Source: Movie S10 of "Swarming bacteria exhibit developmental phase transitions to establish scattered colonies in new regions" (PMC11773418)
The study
The authors spot C. ochracea, which glides using the type 9 secretion system, on agar plates, film the swarms under anaerobic conditions at 37°C, and measure local movement by particle image velocimetry (PIV).

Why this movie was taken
It is the quiver plot (map of velocity arrows) calculated from the stereoscope timelapse in Movie S1: wild-type C. ochracea (ATCC 27872), started from a 5 µl drop on Trypticase Soy-yeast extract-hemin plates with 1% agar, without blood. It shows computed data, not the raw image. Single panel. Each green arrow gives the direction and relative speed of the local group of cells at one point of a regular grid; velocities are smoothed over 10 frames. Arrows are not single cells, and image noise may also produce arrows. Source images were taken every 5 min. The printed clock, in hours, runs from 24 to 55 hr. No scale bar or arrow scale is shown.

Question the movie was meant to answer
Where in the field is movement detected, in which direction and at what relative speed, and how does this change over time?

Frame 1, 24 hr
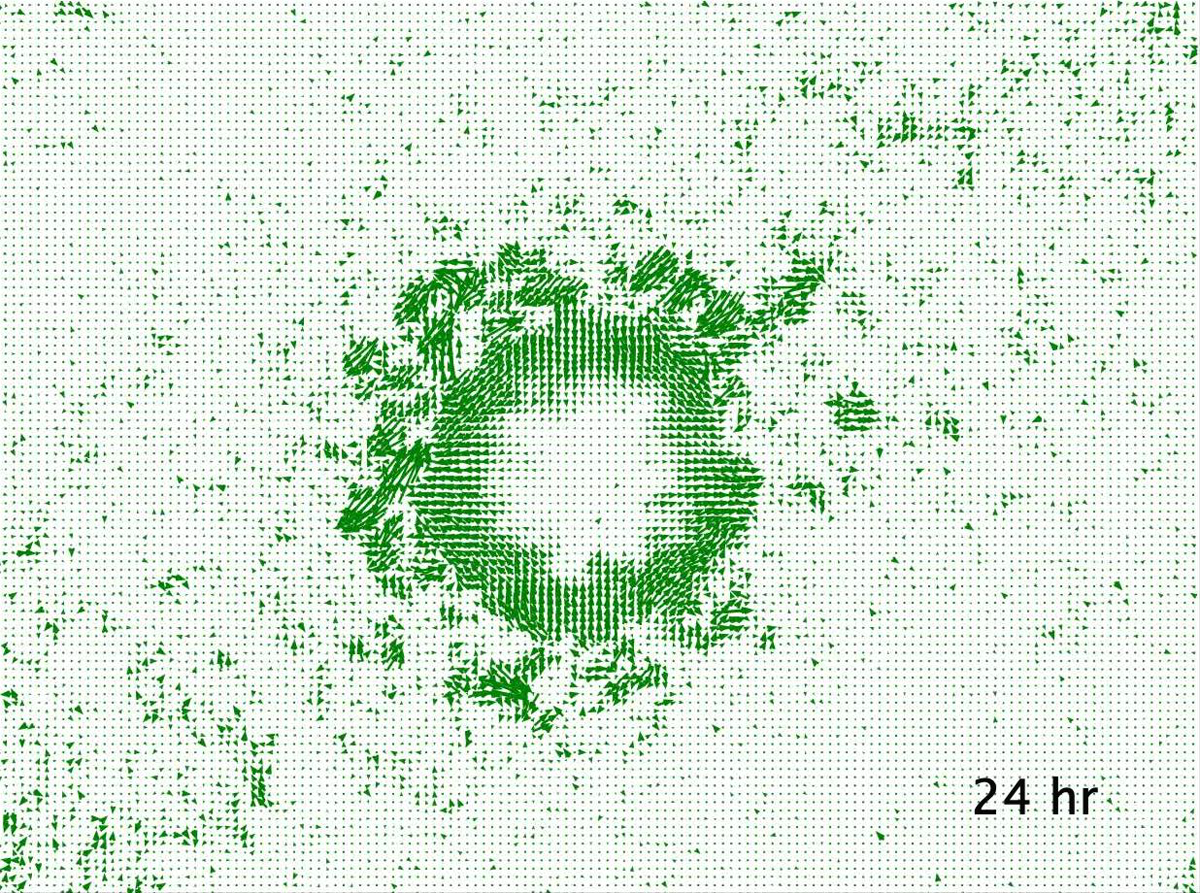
The system is a colony of *C. ochracea*, rod-shaped anaerobes without flagella that glide over surfaces; cells lacking the type 9 secretion system do not move (PMC9127263). In relatives such as *Flavobacterium*, a rotary motor in this system, powered by the proton gradient, drives adhesins such as SprB along the cell surface, so an attached cell crawls. In a swarm, many gliding cells move together while growth adds cells and pressure. This map shows where groups move, and by itself cannot separate gliding from growth.

At 24 hr the colony body is spreading outward all round its margin. A ring of long arrows grades smoothly into a still centre, as expected if growth near the edge pushes a cohesive layer outward. The heads point outward on the flanks but inward above and below, although the raw images of this swarm (Movie S1) show outward motion on every side: the vertical axis is plotted upside down, so headings need a vertical flip. The centre keeps its mottled texture in those images, so it is truly still at this scale.

Just outside, patches of long arrows lie over short strands and small loops of cells that have left the margin. Arrows farther away are probably noise on bare agar.

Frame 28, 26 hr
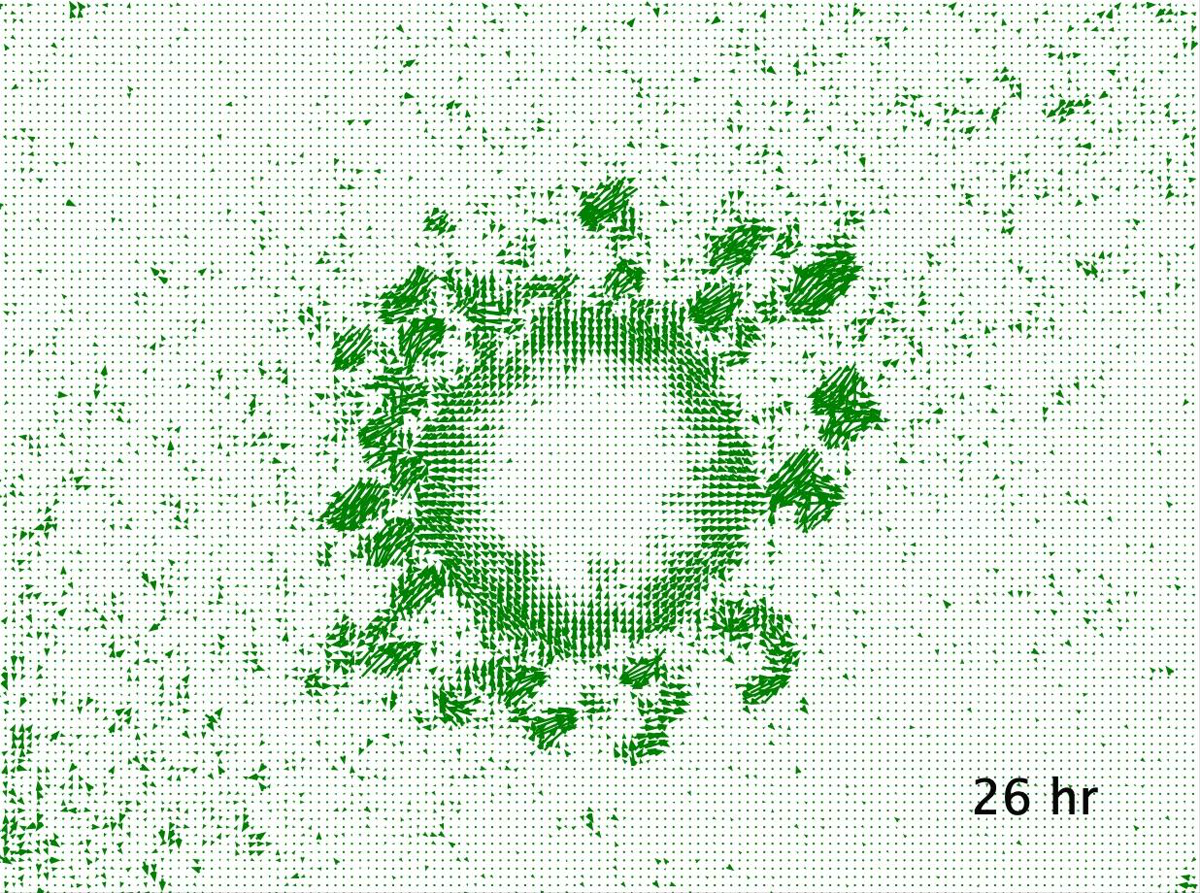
Over these two hours, cells outside the colony organise into discrete moving groups, while the colony body goes on widening. The irregular patches sharpen into compact clusters around most of the circumference. Where the raw images resolve them, they are short strands and small loops of cells: the dense group at the upper right is a short strand, the upper right-flank group a small ring. Their persistence and match to visible structures make them real groups, probably of gliding cells following one another.

Many clusters share the same diagonal axis whichever side of the colony they occupy. Once the inverted vertical axis is allowed for, the flank groups do head away from the colony, but one-sided lighting may favour strands lying in one orientation, so their exact headings are less sure than their positions.

The colony's diameter grows about 1.4% per hour, with little change at its edge. The moving zone behind that edge narrows, however: arrows on the inner side of the ring shorten and the quiet centre widens. Growth probably pushes less from within as the packed interior runs short of nutrients.

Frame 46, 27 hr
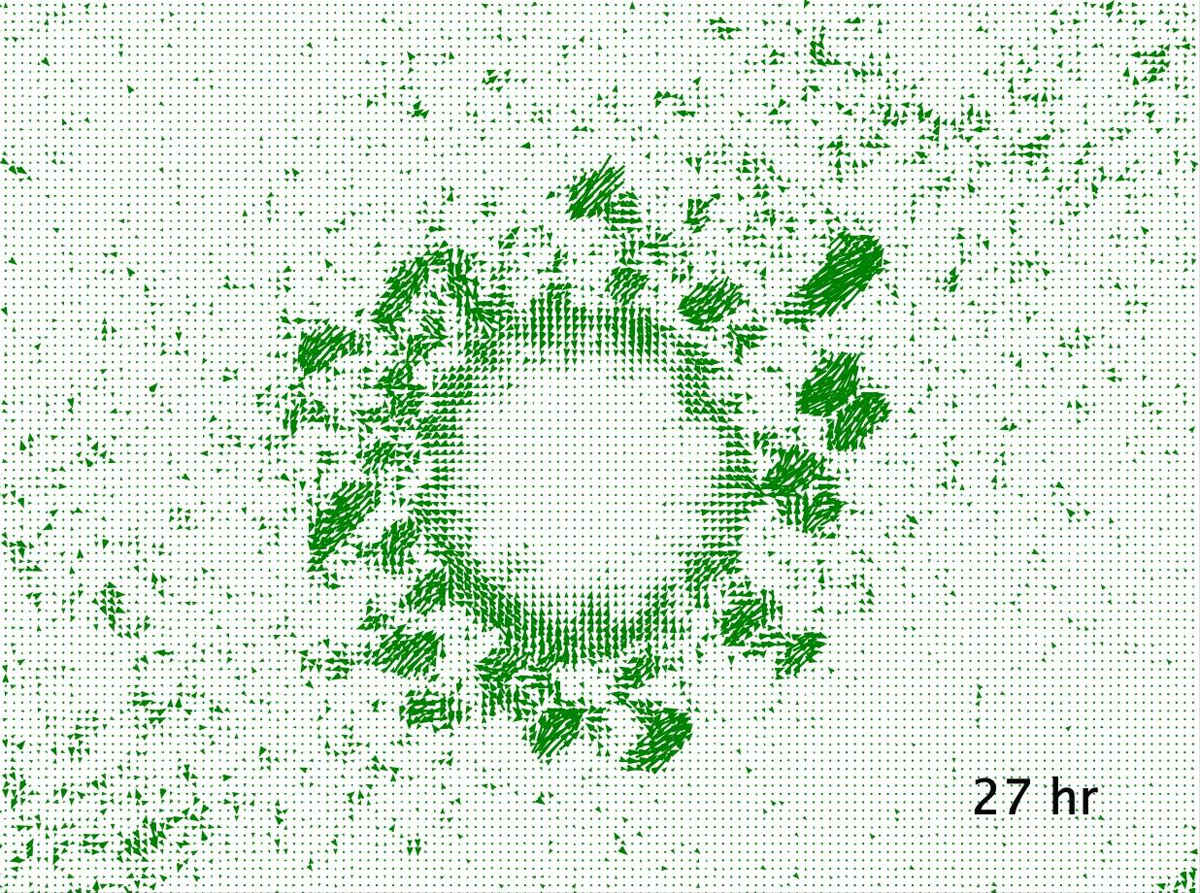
Strands and loops of cells are growing outside the colony, while the colony body goes quiet from the inside out. The upper-right group lengthens because a thin strand, separate from the colony in the raw images, extends outward; one on the upper left flank also shifts outward. Cells gliding head to tail could build such strands, although the map does not show single cells.

On the right flank, the group that separates into two is one small ring: its opposite walls move apart as it widens, leaving a slower middle. Loops are also opening at the upper left. The lower-right arc breaks into two patches and the nearby lower band becomes compact, while a patch near the upper right and several close to the left rim fade as cells there slow or join neighbours.

The colony's edge still advances at about the earlier rate, but the sliding zone behind it is thinner again. Most groups outlast the roughly 50-minute smoothing window, so they report lasting activity.

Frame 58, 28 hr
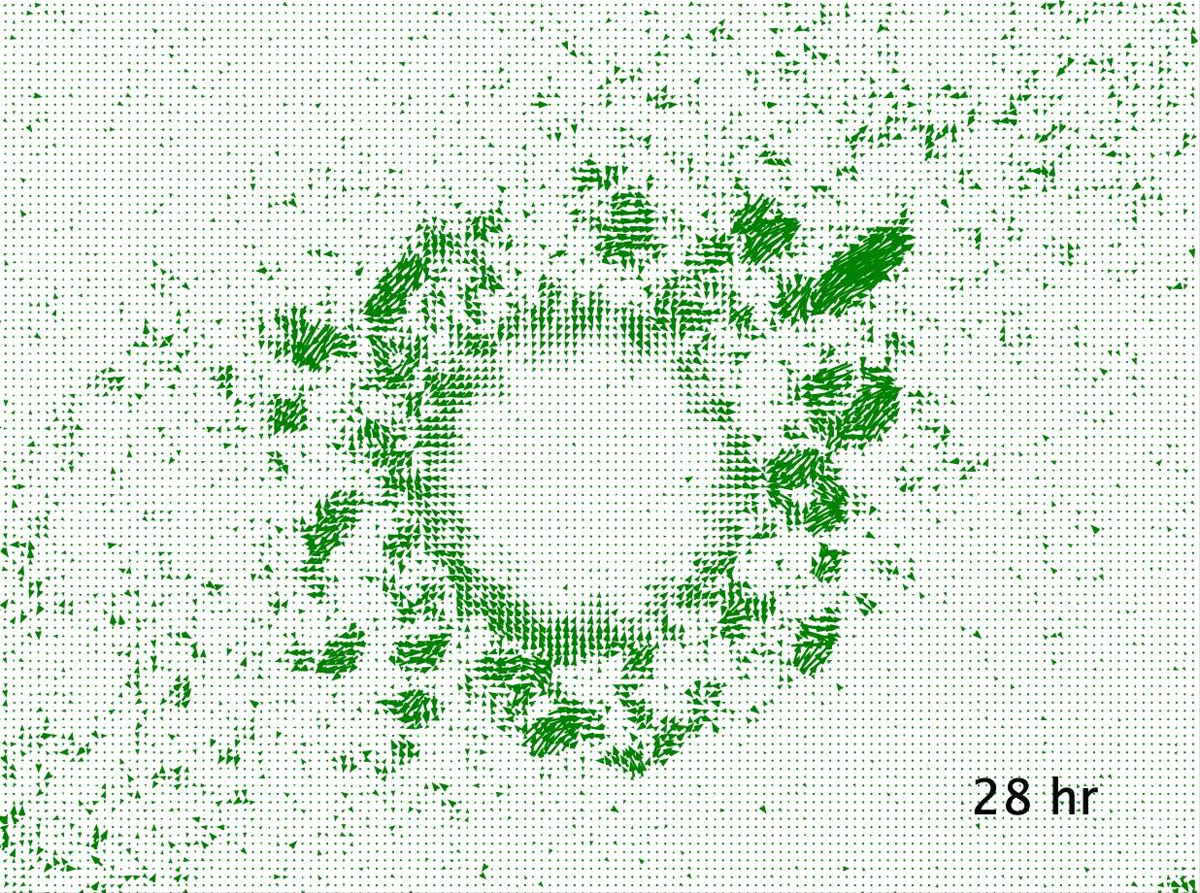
Cells outside the colony now form widening loops and a long strand that has begun to sweep sideways. On the right flank, two patches join into a loop around a slow middle, and the raw images show a real ring of cells there. The pair above it is an older ring already opening into a crescent. The rings grow wider as their walls move outward, so this is an expanding loop rather than a vortex turning in place. Cells may still circulate along the wall, because tracking a uniform line shows its sideways motion but hardly any motion along it.

The upper-right strand stays fast. Its arrows look aligned with it, but once the inverted vertical axis is corrected they point across it, so the whole strand is shifting sideways as it extends. Between it and the colony's top, a new group grows up while a patch closer to the rim loses speed; the large group above the colony and the lower-right arc also fade. Cells thus speed up and stall strand by strand rather than advancing as one front. The colony's edge still creeps outward, with only a thin moving zone behind it.

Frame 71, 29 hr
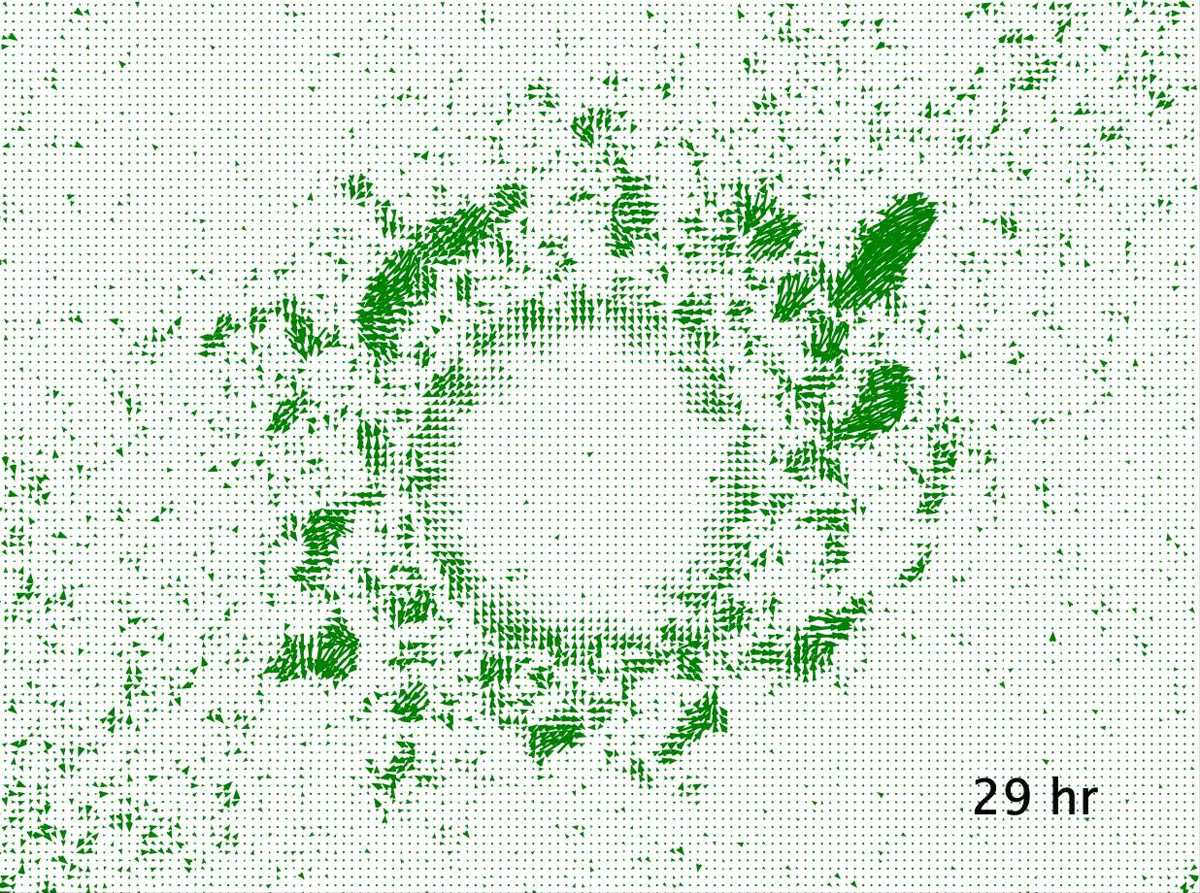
The swarm's strands and loops keep moving at their outer sides while their inner sides come to rest. At the upper left, separate patches join into one curved band, which in the raw images follows the outer walls of a widening oval loop and neighbouring arcs. Its arrows appear to lie along the band, but corrected for the inverted vertical axis they point across it, away from the colony, so the wall is advancing rather than cells streaming round the margin. The upper-right strand extends farther and shifts sideways.

On the right flank the loop's arrows disappear within the hour, yet the ring of cells remains in place: it has stopped widening, not dispersed. In the ring above, the inner wall stops while the outer wall keeps advancing as a crescent. Cells that have stopped probably accumulate or lose access to fresh surface, whereas those on the outer side still have open agar. A thin arc then appears farther out, perhaps the start of another strand.

The colony margin now slows too, most clearly along the bottom in this map, as growth there presumably declines.

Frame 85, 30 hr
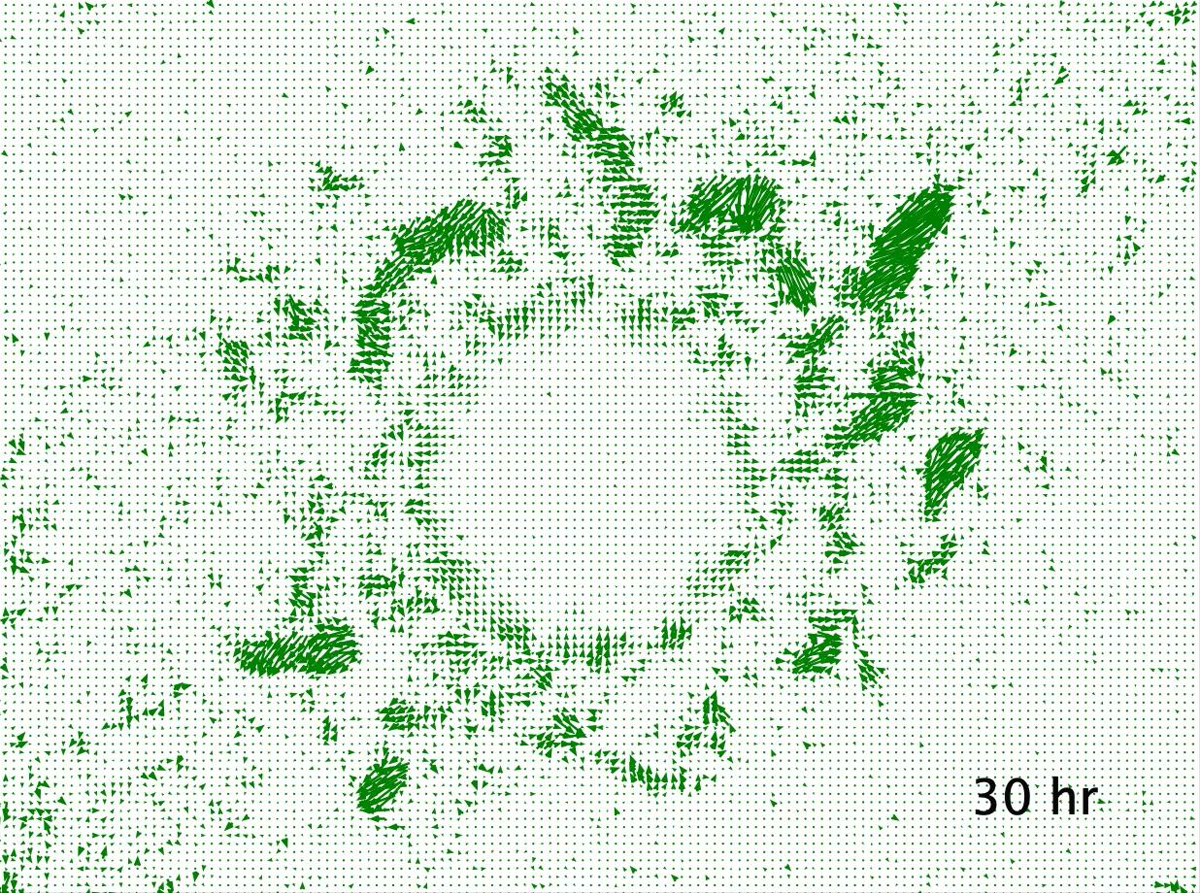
Strands of cells at the swarm's outer edge are lengthening and sweeping sideways, while those nearer the colony stop. The upper-right strand drifts broadside at about 2% of the colony's diameter per hour, several times faster than the colony margin advances. Growth alone is unlikely to move a thin, isolated strand so fast, so cooperative gliding is the better explanation. On the right flank, the thin outer arc strengthens into another dense, fast strand as the group inside it weakens and starts to split.

Above the colony, two patches join into a band running outward whose arrows lie across it, as expected of a thin strand swinging sideways. The neighbouring group widens into an arch with fanned headings; in the raw images it is the wall of a loop opening outward. At the lower left, one strand lengthens and another builds below it, while inner patches along the bottom fade and a thin arc appears beyond them.

The colony margin is weaker and broken into patches, and its advance is slowing, so spreading is passing from the growing body to the strands.

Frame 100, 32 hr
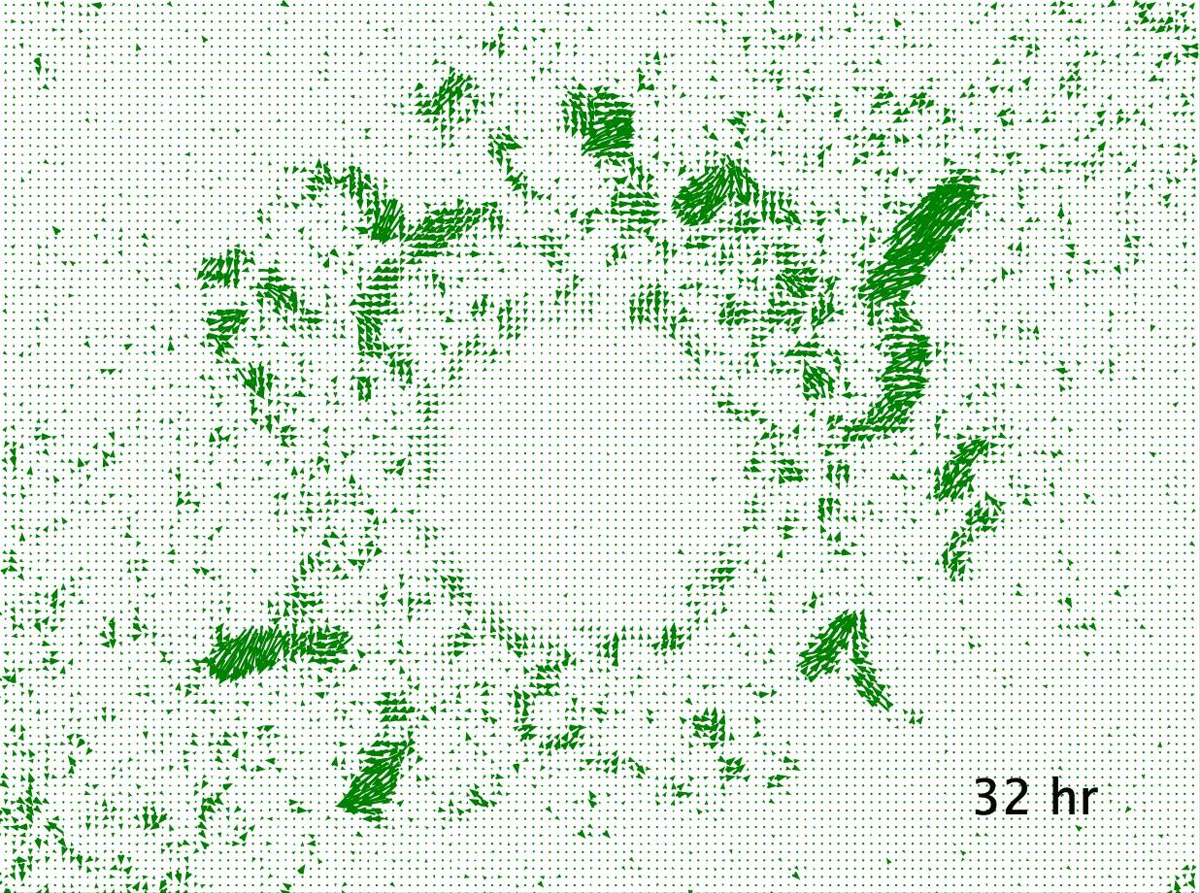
The swarm's fastest cells are now in a few long, thin strands that drift clockwise around the colony, as displayed, while also moving outward. The upper-right strand sweeps broadside at about 2% of the colony's diameter per hour. The group below it becomes a continuous outward-bulging band, the outer wall of the earlier right-flank ring, and reaches toward the strand's base; its arrows lie mostly across it, so the wall is advancing. Both lower-left strands lengthen as their inner ends weaken.

On average, moving groups on every side of the colony share this clockwise drift. A shared turning bias of the gliding cells would produce it, whereas pushing by growth would not; the image could be mirrored, so the absolute sense is uncertain.

Advance is uneven. The upper-left band thins as its loop stops widening while small patches strengthen outside it, and the band above the colony shrinks to the outer part of its strand. The outer right-flank strand weakens and fragments, and the arc below the colony fades. The colony body is nearly still along both sides.

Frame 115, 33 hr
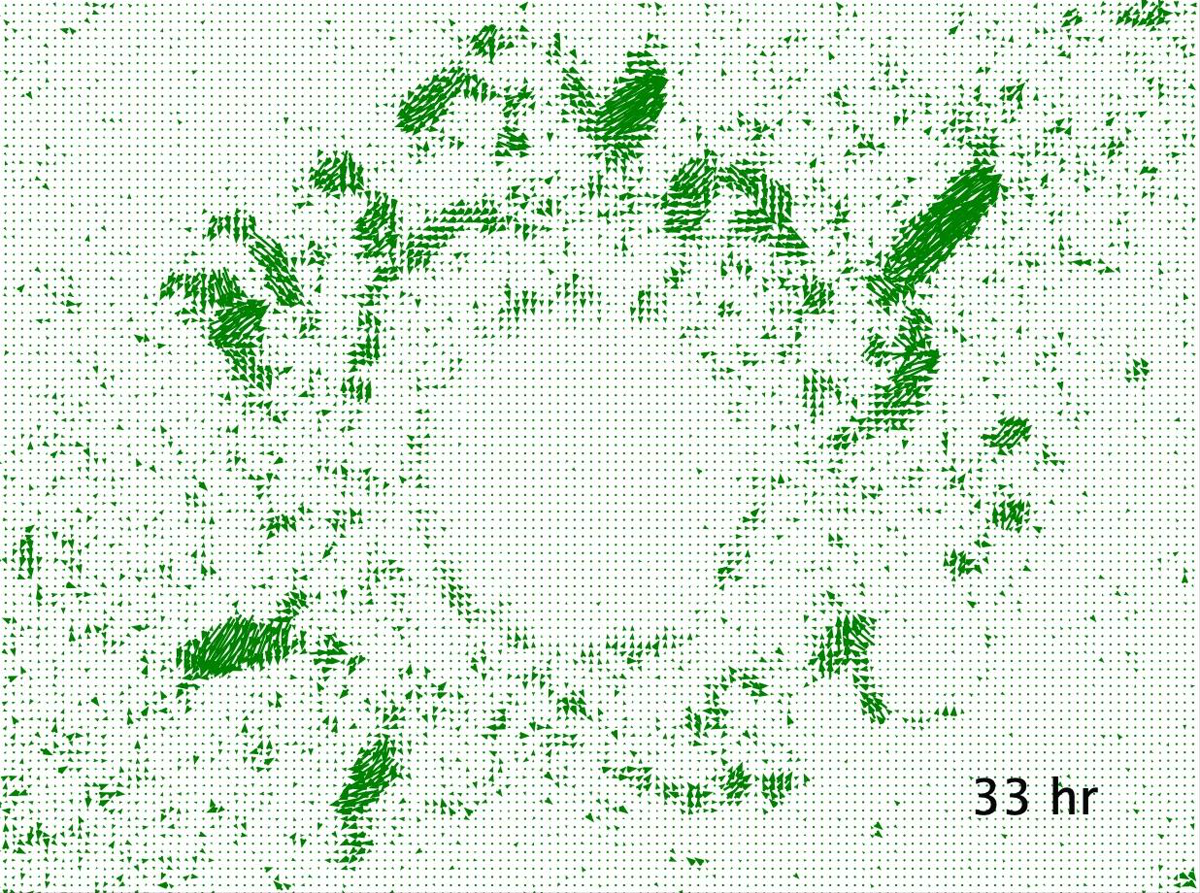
Cells in the long strands keep sweeping outward and clockwise while cells behind them slow. The upper-right strand shifts at tip and base together, still at about 2% of the colony's diameter per hour, so a coherent line of cells is travelling broadside rather than merely lengthening. In the map the curved band below loses contact with the strand's base and shortens; in the raw images its curved wall remains, with only its outer part still moving and a gap to the strand. The larger lower-left strand also moves outward as its inner tail stops.

Other groups are still recruiting motion. Above the colony, one group passes through a V shape and strengthens on its outer right arm, where a strand is brightening in the raw images; the patch to its left grows into an arch, and small patches on the left flank merge into a dense group. More cells joining a strand would make it both brighter and easier to track, but the map cannot show them arriving.

Slower arcs partly outline the colony's upper half outside the old rim, over loops that have nearly stopped widening. Along the bottom, patches regain motion as an arc, so the fading there was not permanent.

